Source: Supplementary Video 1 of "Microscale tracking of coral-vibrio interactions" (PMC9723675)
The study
The authors keep small (3–5 mm) fragments of the reef coral Pocillopora damicornis in microfluidic chambers under controlled flow, light and temperature, expose some to the bacterial pathogen Vibrio coralliilyticus, and film them under a microscope.

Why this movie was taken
It is the control. This fragment was not given bacteria. Single view, fluorescence overlaid on a grey bright-field image, ×4 magnification, inverted microscope. No dye was added: the coral's own green fluorescent protein (GFP; described as green in the paper, but yellow to yellow-green in these frames) marks coral tissue, and chlorophyll autofluorescence (red) marks the symbiotic algae. In the paper's figures grey is the coral skeleton and labelled bacteria are cyan. The methods give one image every 15 min; the file has more frames than that implies, so the exact frame interval is unsure. The printed clock runs from about 50 s to about 14 h 31 min. Scale bar 200 µm.

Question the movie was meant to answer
How do the polyps, the tissue and the two fluorescence signals of an unchallenged fragment behave over time in the chamber?

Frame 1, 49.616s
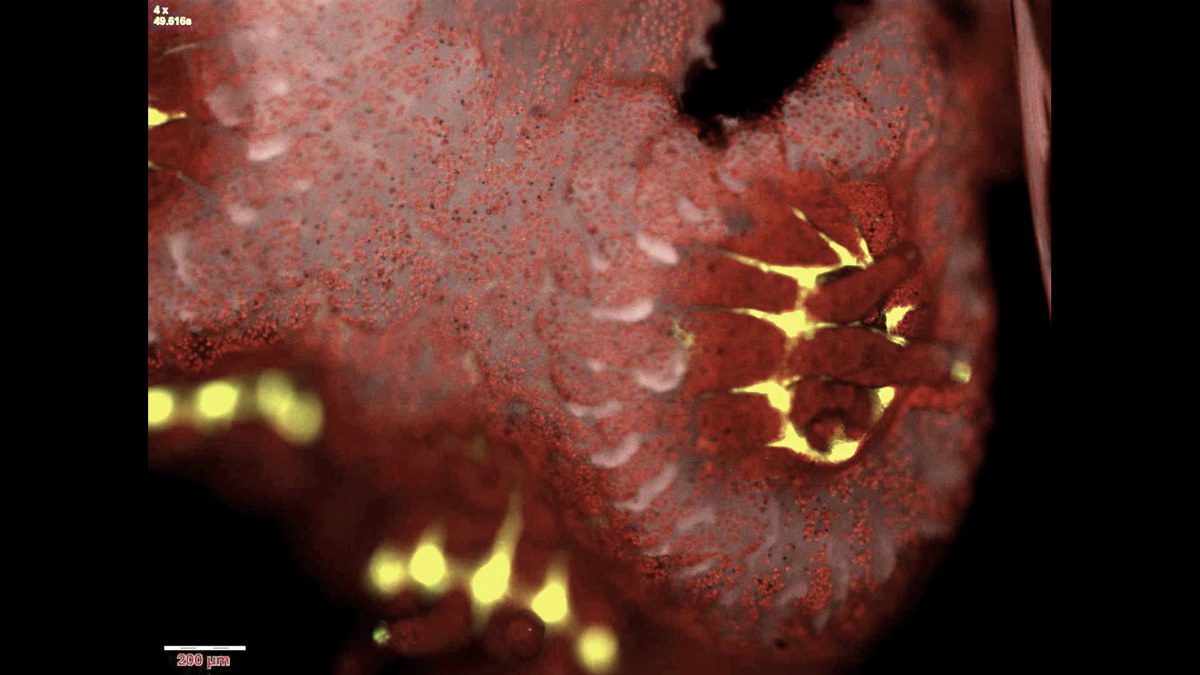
This is a living partnership built over a skeleton the animal secretes. Polyps of *Pocillopora*'s family are small, tentacled, and joined by a thin sheet of tissue, the coenosarc, so the fragment behaves as a connected colony. Algae live inside the cells of the inner layer (gastrodermis), and in corals generally they pass photosynthate to the host, while the polyps also capture prey and can retract when disturbed. With no bacteria added, the movie asks what confinement, flow and illumination alone do to polyp behaviour, tissue integrity and the two natural signals, the baseline for judging infection.

At the start the fragment looks intact and active. The polyp near the fragment's edge is at least partly expanded, with blunt tentacles reaching outward, one carrying a GFP-bright tip. Its GFP is concentrated in patches and radiating strips between the tentacle bases around the oral disc, rather than spread through all the tissue. Two neighbouring polyps show similar rows of bright patches, blurred because they lie out of focus. Chlorophyll marks algae as separate dots across the coenosarc, where pale skeletal projections show through, and as a denser glow in the polyps, probably because the tissue there is thicker or folded. Between the edge polyp and the dark gap in the fragment the coenosarc stands up in rounded, see-through domes, as if swollen with seawater. One frame cannot establish health or movement.

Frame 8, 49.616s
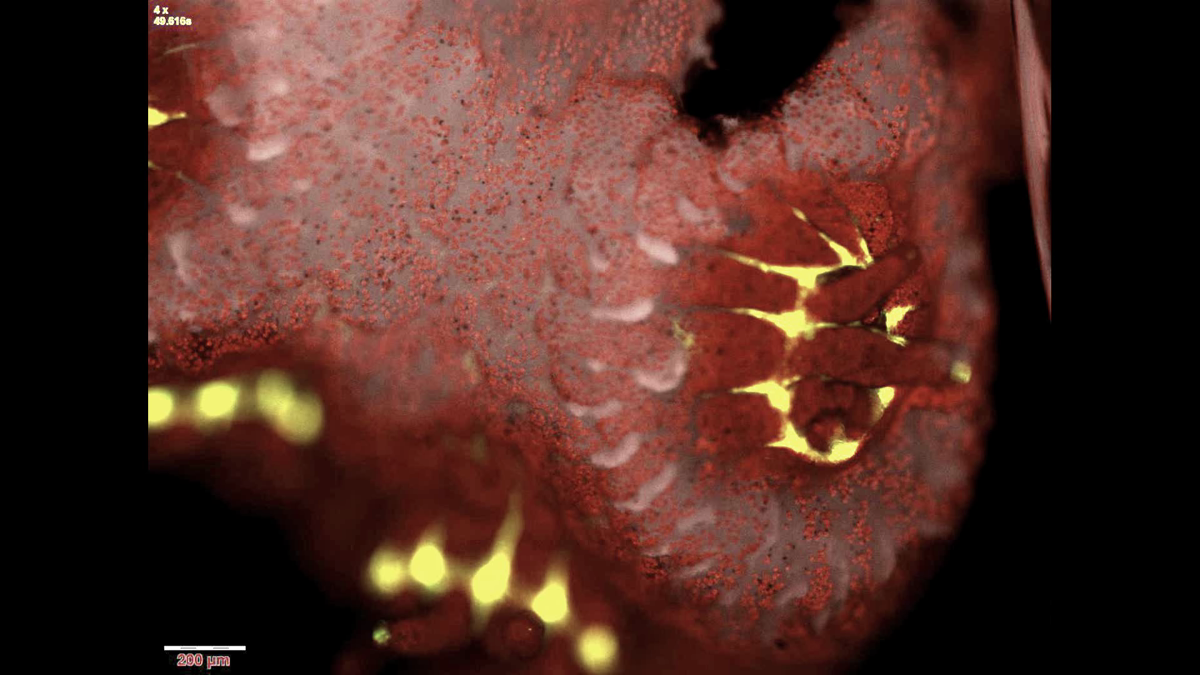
The coral shows no change here, and none could be expected: the printed clock still reads 49.616 s, so this is the same recorded moment held over several video frames. The identical tentacle postures, GFP patches and algal dots are therefore not evidence that the polyp is holding still, that its tissue is stable or that its symbionts are being retained. Those readings need a later clock time. Each recorded moment is held for about seven video frames, so the 442 frames of the file are 59 images taken 15 min apart.

The starting state remains a partly extended polyp with continuous-looking coenosarc around it. Polyps can move within seconds to minutes, so sparse sampling could miss whole contraction and re-expansion cycles.

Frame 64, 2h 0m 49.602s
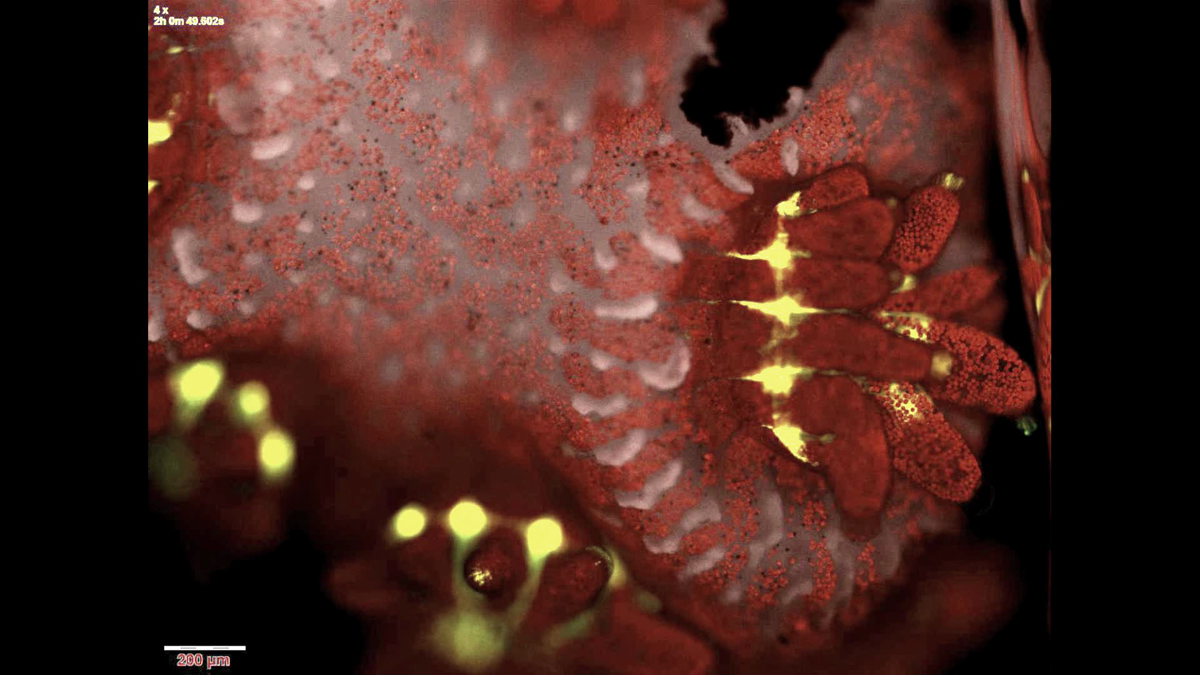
The polyp at the fragment's edge first draws in and then opens. By 15 min its crown is smaller, its tentacles are curled over one another and the GFP strips on its column are shorter. By 30 min the tentacles have lengthened and fanned out to the tissue margin. At 1 h 45 min several are short or curled while others stay long, and by 2 h the crown is spread again. Such partial, reversible shortening points to muscle control rather than collapse. In corals generally, tentacles are hydrostatic: in another stony coral they are hollow and expand by holding seawater (PMC11269664), and muscles shorten them. Extension exposes more surface for prey capture, gas exchange and, through the algae packed in the outer tentacles, light capture.

The coenosarc deflates too. The domes beside the gap are gone by 15 min, and the sheet lies flat, showing skeletal projections and a pale rim along the gap. Seawater has probably drained out of it; in coral colonies fluid travels between polyps and through a canal system (PMC8466926).

The neighbouring polyps shift, but not in step: one fades near 1 h while the edge polyp stays open, probably by retracting or leaving focus. GFP stays at the tentacle bases and some tips, so its changing pattern mainly follows folding. Algae remain throughout, with no obvious tissue loss.

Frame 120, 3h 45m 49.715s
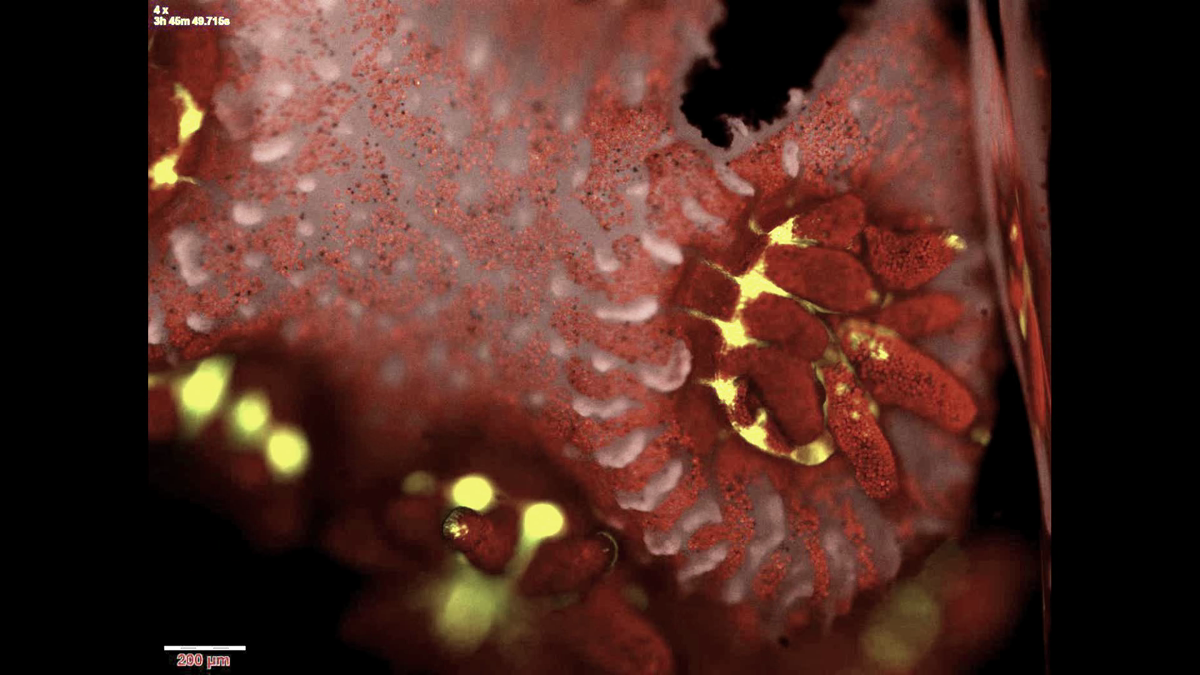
The polyps keep cycling between extension and contraction, only partly in step. The edge polyp holds its long tentacles to about 2 h 15 min, then draws in; by 3 h they are shorter and no longer cross the tissue margin. At 3 h 45 min a couple have lengthened again. Algae in the outer tentacles look more closely packed than at 2 h, as expected if the wall shortens around the same cells.

The lower neighbour goes further. At 3 h its GFP patches have merged into one blurred mass and its tentacles are gone from view; by 3 h 15 min the patches are separate again, and tentacles follow. Because the nearby coenosarc stays sharp, this favours retraction over focus drift, including for the similar fading near 1 h. Another neighbour stays open, so this is probably local nerve and muscle activity, not a colony-wide alarm.

The edge polyp's GFP now traces a curved band around the oral disc, probably because the crown has tilted. The coenosarc and its algae are unchanged.

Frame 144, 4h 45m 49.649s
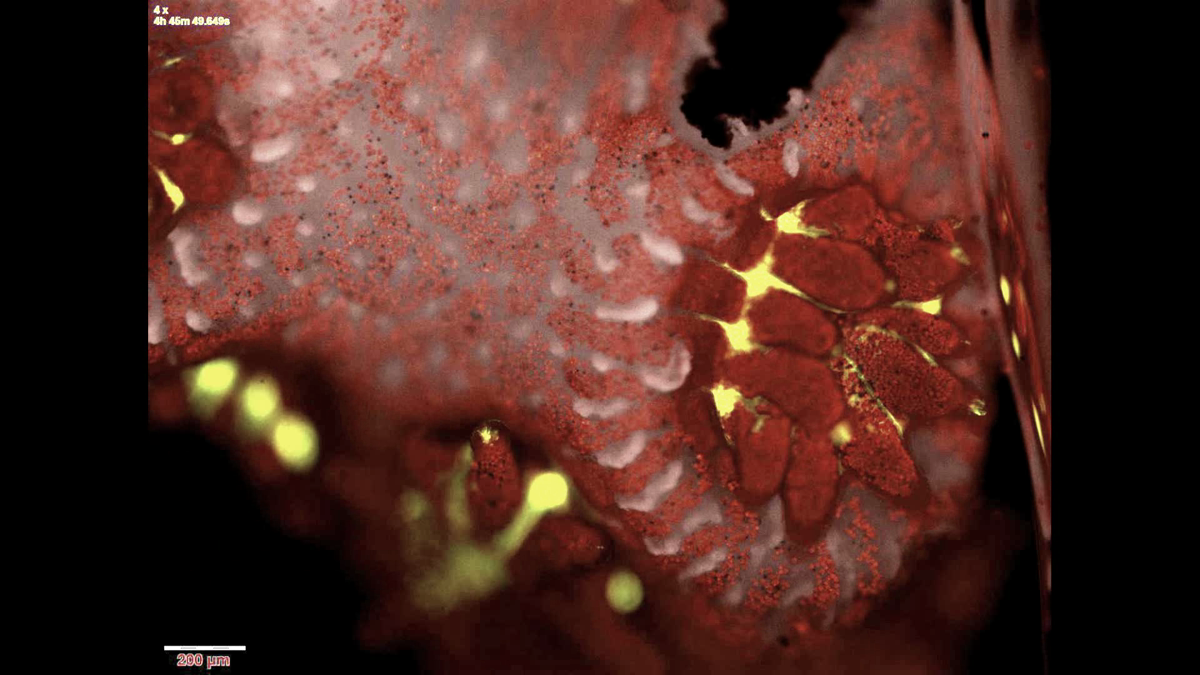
The polyps go through another cycle of deflation and refilling, and again two neighbours contract together. At 4 h the lower polyp is withdrawn again, its tentacles gone and its GFP gathered into a cluster of blurred lobes, while the edge polyp's tentacles are slimmer and its crown smaller. By 4 h 15 min both are recovering. At 4 h 45 min the edge polyp's tentacles are thick and crowded, as expected if seawater has refilled the gut cavity, and the lower polyp bends a tentacle with a GFP-bright tip toward the coenosarc.

Both polyps were also drawn in at 3 h, the lower one each time much more than the edge polyp. A local nerve signal or shared fluid through the coenosarc could link them, though the polyp with three GFP patches hardly changes and two coincidences may be chance.

The edge polyp's curved GFP band had split into separate patches by 4 h, which fits refolding better than new expression. The coenosarc and its algae remain intact.

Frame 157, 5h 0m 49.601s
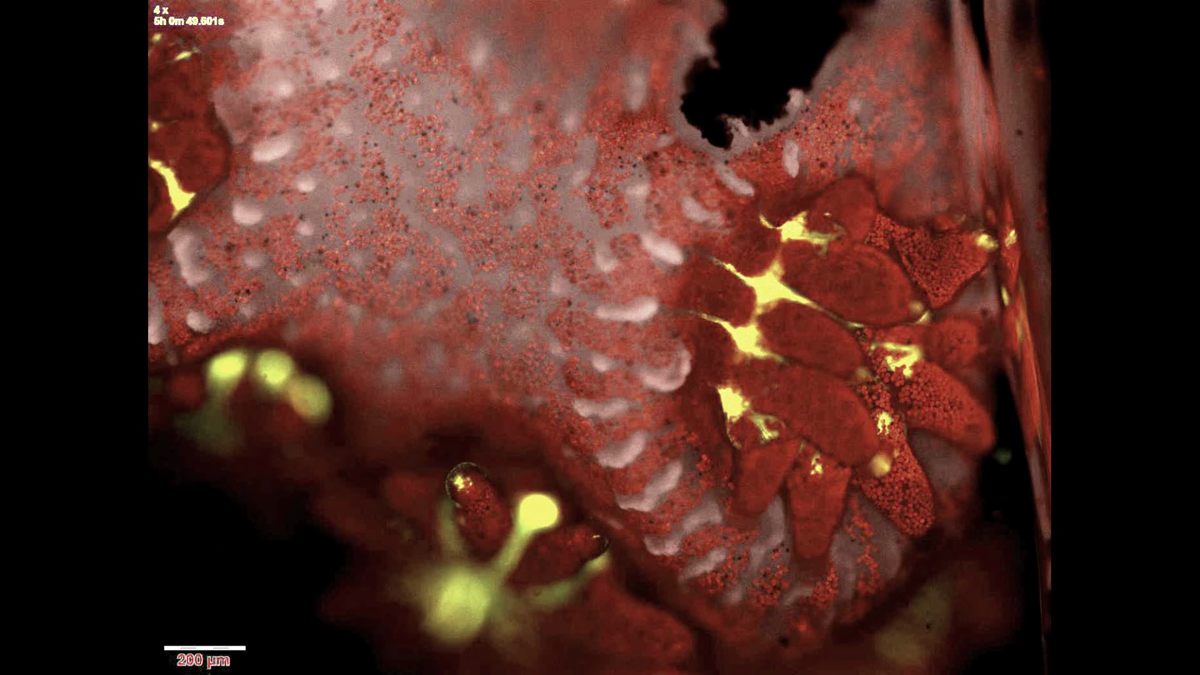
The edge polyp extends further, probably as seawater fills its gut cavity and its tentacle muscles relax. Several outer tentacles now taper outward, and one reaches almost to the structure beside the fragment. Algae in these tentacles resolve as distinct, more widely spaced dots, as expected if a stretched wall spreads the same cells apart, though a tilt into focus could add to this. Its GFP patches again shift with the tentacles, and those on the inner side barely change.

The lower polyp swings its GFP-tipped tentacle away from the coenosarc. A clear dome now shows over the tip, with GFP and algae beneath. It is probably algae-free outer epithelium; in corals generally, tentacle tips are rich in stinging cells.

The polyp with three GFP patches moves too: its diagonal row becomes an arc and one patch dims, so it is not as still as I suggested. The coenosarc and its algae remain intact.

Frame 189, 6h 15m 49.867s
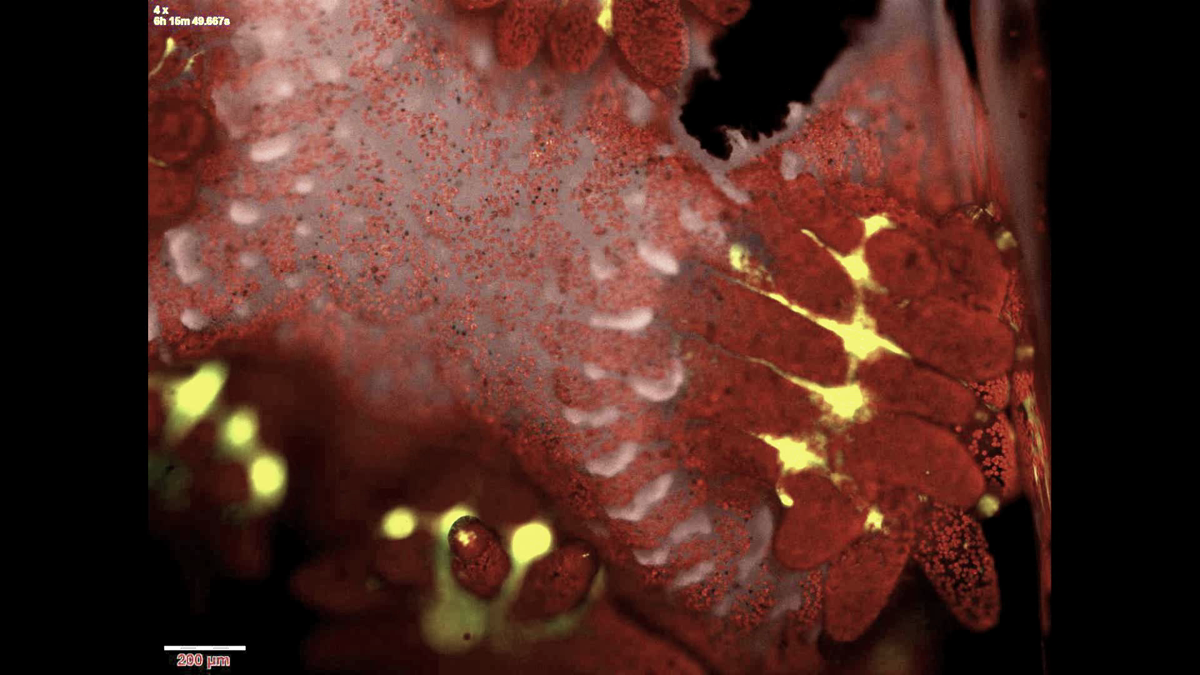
The polyps pass through a deeper shared withdrawal and then inflate more than at 5 h. At 5 h 15 min the lower polyp and the three-patch polyp have both almost vanished, while the edge polyp stays open, turning its GFP-rich oral disc into view and splaying its tentacles all round. By 5 h 30 min its crown has narrowed while the lower polyp's GFP patches return; by 5 h 45 min both neighbours are back. A third episode of neighbours changing together strengthens the case for colonial signalling, though the edge polyp's different response argues against one uniform command.

The edge polyp then swells to 6 h 15 min. Its row of GFP patches moves outward by roughly 200 µm and the strips lengthen, probably as the body column fills and stretches. Algae in the outermost tentacles separate into clusters with dark gaps, consistent with a distended wall. Another polyp extends its tentacles beside the dark gap in the fragment. The coenosarc stays continuous, with algae throughout, so these large movements occur without visible tissue loss.

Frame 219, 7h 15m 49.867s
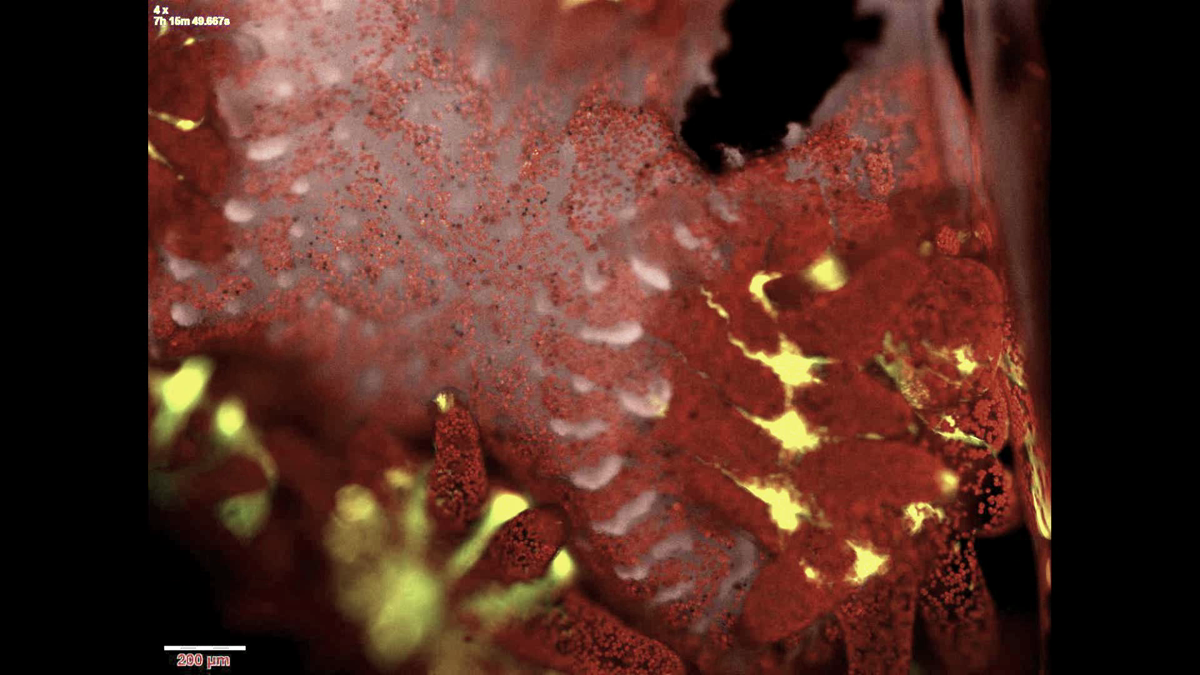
The polyps stay inflated while changing how they lean and share the space. The edge polyp broadens by 6 h 45 min, narrows to slender, separated tentacles at 7 h, then swells again. Its inner GFP row swings back toward the coenosarc, and a second set of patches stays visible among the outer tentacles, so the GFP probably rings the oral disc and tilt reveals the far side.

The lower polyp opens furthest so far: a GFP-tipped tentacle stretches beside the coenosarc while GFP strips radiate from a blurred centre, probably its oral disc. The polyp by the dark gap retracts by 6 h 45 min, returns at 7 h, then fades again, opposite to the edge polyp. Shared gut fluid could do this, but the evidence is thin, since both were open at 6 h 15 min.

The coenosarc near the gap rises again into a rounded, algae-studded dome over the skeletal projections, like the domes at the very start, so this tissue probably refills with seawater as well as the polyps. The skeleton itself has begun to turn slowly in place, about 2–3° in this hour, shifting projections near the edge polyp by roughly 40 µm, too little to explain the polyp's movements. No tissue loss is evident.

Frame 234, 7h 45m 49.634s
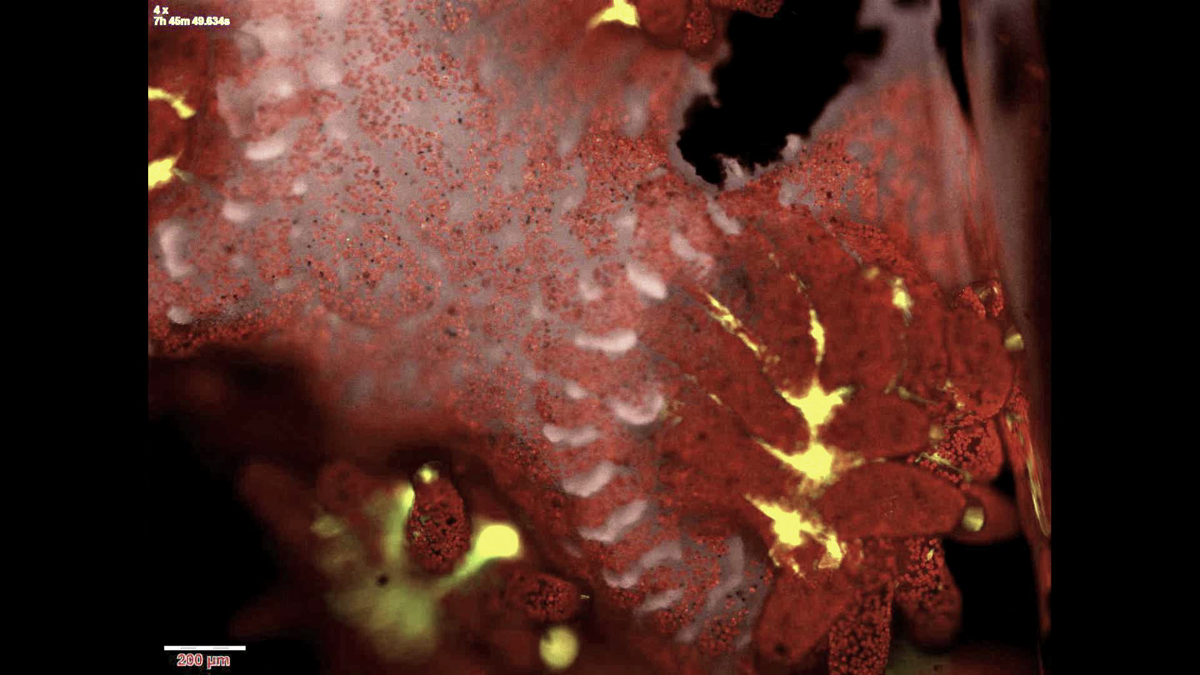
The polyps go out of step: one withdraws completely while its neighbours stay open or emerge. The three-patch polyp still shows two bright GFP patches at 7 h 30 min, but by 7 h 45 min it has gone, leaving dark water beside the coenosarc. The lower polyp only draws its GFP-tipped tentacle back from the coenosarc and keeps its crown partly open. Meanwhile the polyp by the gap extends tentacles again and another, at the far side of the fragment, shows brighter GFP. This favours local muscle control, with any colonial coupling weak, and weakens my idea of fluid exchange, since the gap polyp and the edge polyp are now open together.

The edge polyp turns its crown: GFP patches crowd together and long strips run from the tentacle bases down its column toward the coenosarc.

The algae-dense coenosarc dome had flattened by 7 h 30 min, exposing skeletal projections. That supports a temporary swelling or fold rather than a gain and loss of algae.

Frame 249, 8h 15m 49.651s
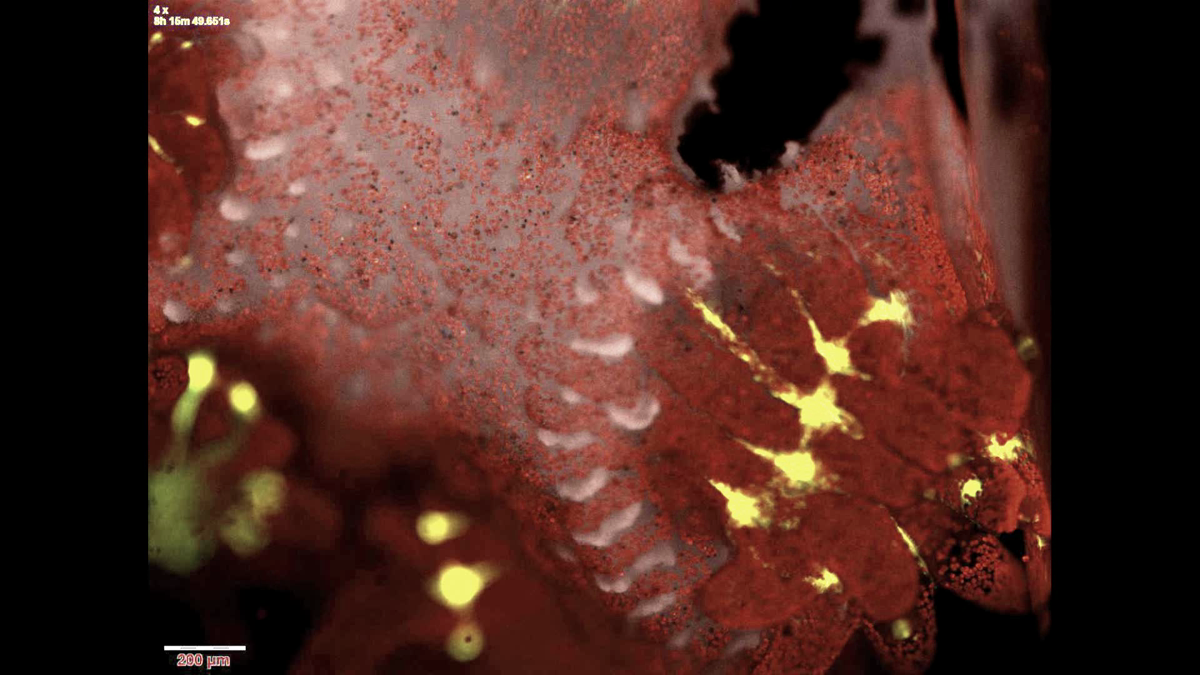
The two neighbouring polyps swap roles, showing how quickly and independently each can withdraw and recover. The three-patch polyp, gone at 7 h 45 min, is back by 8 h with its tentacles and GFP patches, so its disappearance was retraction, not tissue loss. The lower polyp opens wider at 8 h, then by 8 h 15 min has lost its visible tentacles and radiating GFP strips, leaving a few compact bright spots. Its neighbour stays open throughout, which again favours local muscle control over a colony-wide signal. The gap polyp withdraws from view by 8 h.

The edge polyp broadens and its GFP row grows from three main patches to five, probably because a wider, tilted oral disc exposes more of the same ring. In the three-patch polyp, strips join a blurred GFP centre to the bright spots, supporting GFP that radiates from the oral disc to the tentacle bases.

The coenosarc remains continuous, with algae throughout.

